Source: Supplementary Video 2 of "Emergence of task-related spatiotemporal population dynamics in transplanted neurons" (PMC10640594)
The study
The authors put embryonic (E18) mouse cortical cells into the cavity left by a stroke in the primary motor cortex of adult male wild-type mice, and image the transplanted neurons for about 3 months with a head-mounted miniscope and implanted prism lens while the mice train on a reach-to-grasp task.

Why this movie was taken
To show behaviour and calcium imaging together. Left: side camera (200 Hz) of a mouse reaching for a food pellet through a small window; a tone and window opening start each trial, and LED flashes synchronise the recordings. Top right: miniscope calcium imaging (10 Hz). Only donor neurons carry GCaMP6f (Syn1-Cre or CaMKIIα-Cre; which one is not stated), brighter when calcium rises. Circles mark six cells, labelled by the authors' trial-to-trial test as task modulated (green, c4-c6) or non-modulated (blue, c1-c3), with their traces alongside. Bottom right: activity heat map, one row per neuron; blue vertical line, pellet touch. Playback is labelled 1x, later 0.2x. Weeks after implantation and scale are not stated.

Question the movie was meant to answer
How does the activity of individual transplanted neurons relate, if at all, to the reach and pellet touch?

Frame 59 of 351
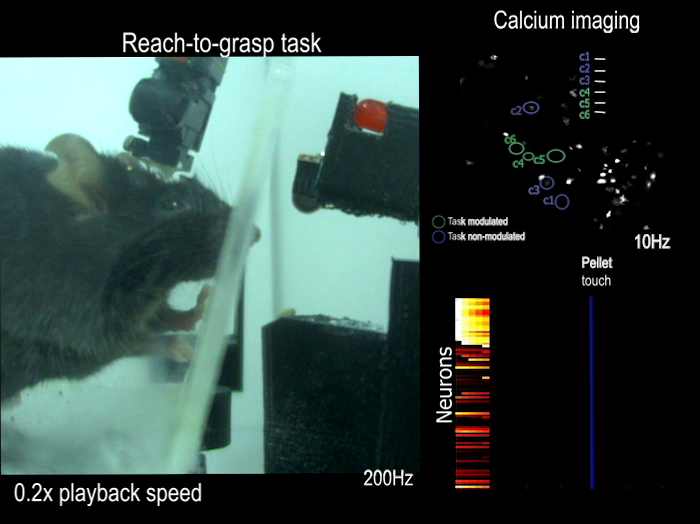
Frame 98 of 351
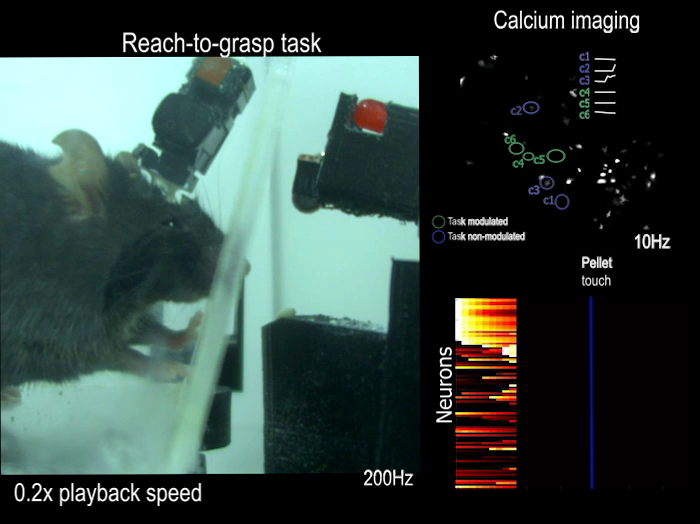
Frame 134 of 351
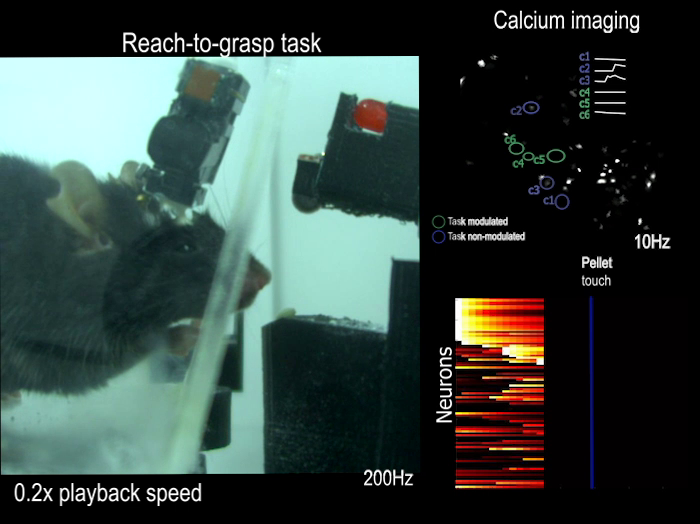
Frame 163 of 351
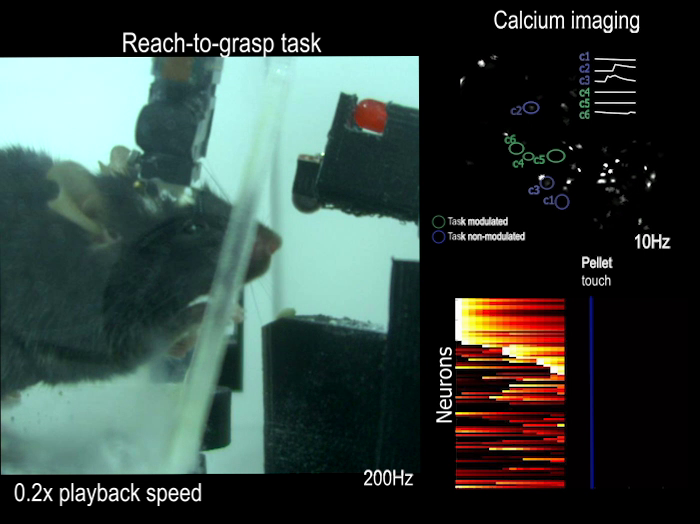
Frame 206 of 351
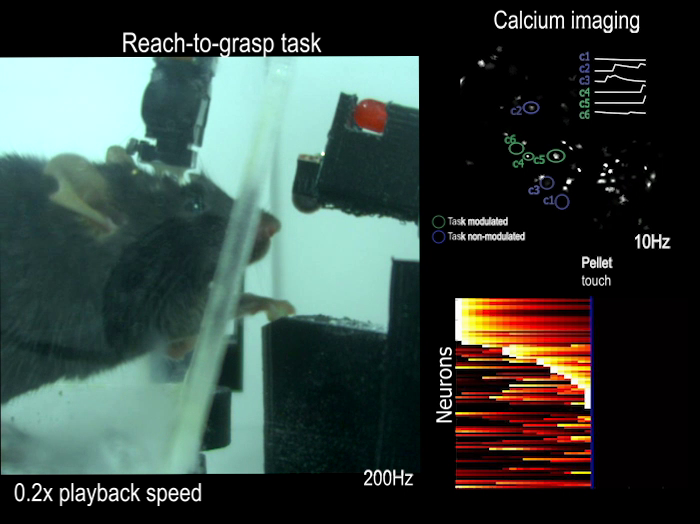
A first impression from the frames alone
Some contact-peaking neurons had already fired together about 1.2-1.5 s earlier, when the digits were spread under the chin. Several neighbouring rows step up in close succession early in the window, around the snout withdrawal and digit spreading. These rows lie at about the level of the block that later peaks at or just before touch. c2 shows the same double pattern: a rise before the reach and another in late extension. Sorting uses only the largest peak, so it does not explain why earlier, smaller events should gather in these rows. A possible reading is a donor ensemble engaged twice, perhaps by digit opening or forepaw posture, which occurs in both episodes. Row matching is by eye, and spontaneous co-firing is possible.

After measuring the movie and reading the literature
Some grafted neurons fire before reaching and again
In one filmed reach, 6 of the 10 transplanted neurons that peaked just before pellet touch also had an earlier, usually smaller event 1.1-1.4 seconds before that peak, but these events were staggered rather than simultaneous, nothing ties them to finger spreading, and the paper already plots grafted neurons firing both before and around the touch.

The limits come first. This is one trial. Door time, tracked digits, cell numbers and further trials are not available, so the cause of the early events is untested, and neither other movie opened contains a reach.

The question is whether transplanted neurons that peak when the paw meets the pellet had already fired together more than a second earlier, as the digits were spread. I decoded the heat map and rebuilt its rows. Ten of about 95 rows peak in the column ending at the touch line. Six of those ten step up earlier, 1.1-1.4 s before their own peak, against 3 of 30 later-peaking rows and 3 of 15 earlier ones. So the first reader saw something in the picture. It is weak: only three of ten have a large early step, stricter thresholds or wider windows weaken the contrast, and after allowing for the choice of block and window P is 0.04. Simpler sampling had exaggerated it.

"Together" is not supported. The six onsets spread over four 0.1 s bins, no tighter than jittered data (P=0.50, though six onsets give little power). Of the circled cells, c3 fires early but next well after touch, and it and c2 are labelled non-modulated; task-modulated c4 and c5 are silent before the reach and c6 nearly so. c2's trace rises twice, but its image brightens at other times, so its place in the block is unsettled.

The digit-opening cause is not supported. Paws are raised with digits visible before most steps, the head moves at the same time, and the spreading paw cannot be securely followed into the reach. Image motion is highest in the two busy columns, so a movement link of some kind is open. Digit splay is decodable in healthy mouse cortex, which makes the idea plausible, not shown.

My reading, inferred, is general pre-reach activity followed by activity around touch, with some cells in both. The paper plots this: Fig. 4b shows tracked donor cells firing after door opening and again around touch, and Fig. 2c Late has early events about 1 s before touch; the text reports cue-driven cells. Two things go against it: the contact rows exceed later rows (6/10 against 3/30), and the movie shows no door event while Fig. 4b's interval is longer. Chance is the main rival; in a movie without shown behaviour about 4% of overlapping windows look similar, which also means six of ten is nominally unusual.

What remains is a small, post hoc excess in one trial of a pattern the authors already display. Fig. 3's panels were not viewed.

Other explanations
1) Chance or spontaneous co-firing picked out after the fact, about 28%. For: one trial, block and window chosen by eye, look-elsewhere P only 0.04, fades at stricter thresholds; Video 1 has strong synchrony (onset variance 102 vs shift null 15, null maximum 19). Against: in Video 1 only 7 of 190 overlapping windows with >=6 cells reach >=60% early firing, and the mean early fraction is 11% in both pseudo-contact and later cells, so 6/10 is nominally unusual. Those windows are not independent, and Video 1's mouse, week and state are not stated.
2) Contact ensemble re-engaged by digit opening or forepaw posture, about 5%. For: digits are splayed at frames 73-93, overlapping the early columns; healthy mouse M1 and S1 carry digit-splay information; the excess in contact rows. Against: paws are raised with digits visible at frame 59, before most of the steps; head and snout move at the same time; which paw spreads and which reaches could not be followed; onsets are staggered; c4 and c5 have no early event; c2 and c3, the circled cells that do, are labelled non-modulated. No regression on tracked digits was run, and one trial could not support it.
3) Display or processing artefact making the grouping, about 7%. For: nearest-pixel sampling inflated the count to 8/10 or 9/10 before reconstruction gave 6/10; trace, panel and heat map update every 9, 15 and 10 frames; c2's panel and trace disagree, and c5's panel has a second rise at frame 258 absent from its trace; traces are foopsi-denoised and the paper's heat maps min-max scaled; crosstalk could not be tested. Against: the three large steps survive reconstruction.

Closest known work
Nearest: PMC10640594, the source paper (opened): donor neurons plotted firing after door opening and again around touch (Fig. 4b). Same kind of double firing; differs in a longer interval and in not grouping cells by contact peak. What is left as new is only a one-trial excess (6/10 vs 3/30) in contact-peaking rows, not established. PMC12885482 (opened): joint angles including digit splay decoded from healthy mouse M1/S1; relevant to the proposed cause, but host cortex, tracked digits and many trials. PMC13331482 (opened): cue-, lift- and contact-aligned modulation of healthy mouse neurons in reach-to-grasp; not grafts. PMC5095296 (abstract only): the same motor cortex population acts in preparation and in movement with reorganised correlations. PMC6811620 (abstract only): context-dependent coding of equivalent grasps in mouse M1.

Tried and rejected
Nearest-pixel row sampling gave 8/10 or 9/10 contact rows, p<0.001 in the best window, and a clustering P of 0.001; rejected because neighbouring rows bleed into each other, replaced by 95-row least squares. Raw pixel rows gave 11/20 contact against 6/60 later, consistent with 6/10 against 3/30. Matching panel spots to rows: no preferred lag and many ties, so contact rows could not be placed in space and crosstalk was not tested. Door or LED change in the slowed clip: none seen. Image motion per column is highest in columns 7-8, the busy columns, which mildly favours a movement link; it mixes head, body and paws and was not tested as a predictor. Literature searches gave nothing closer than the source paper.

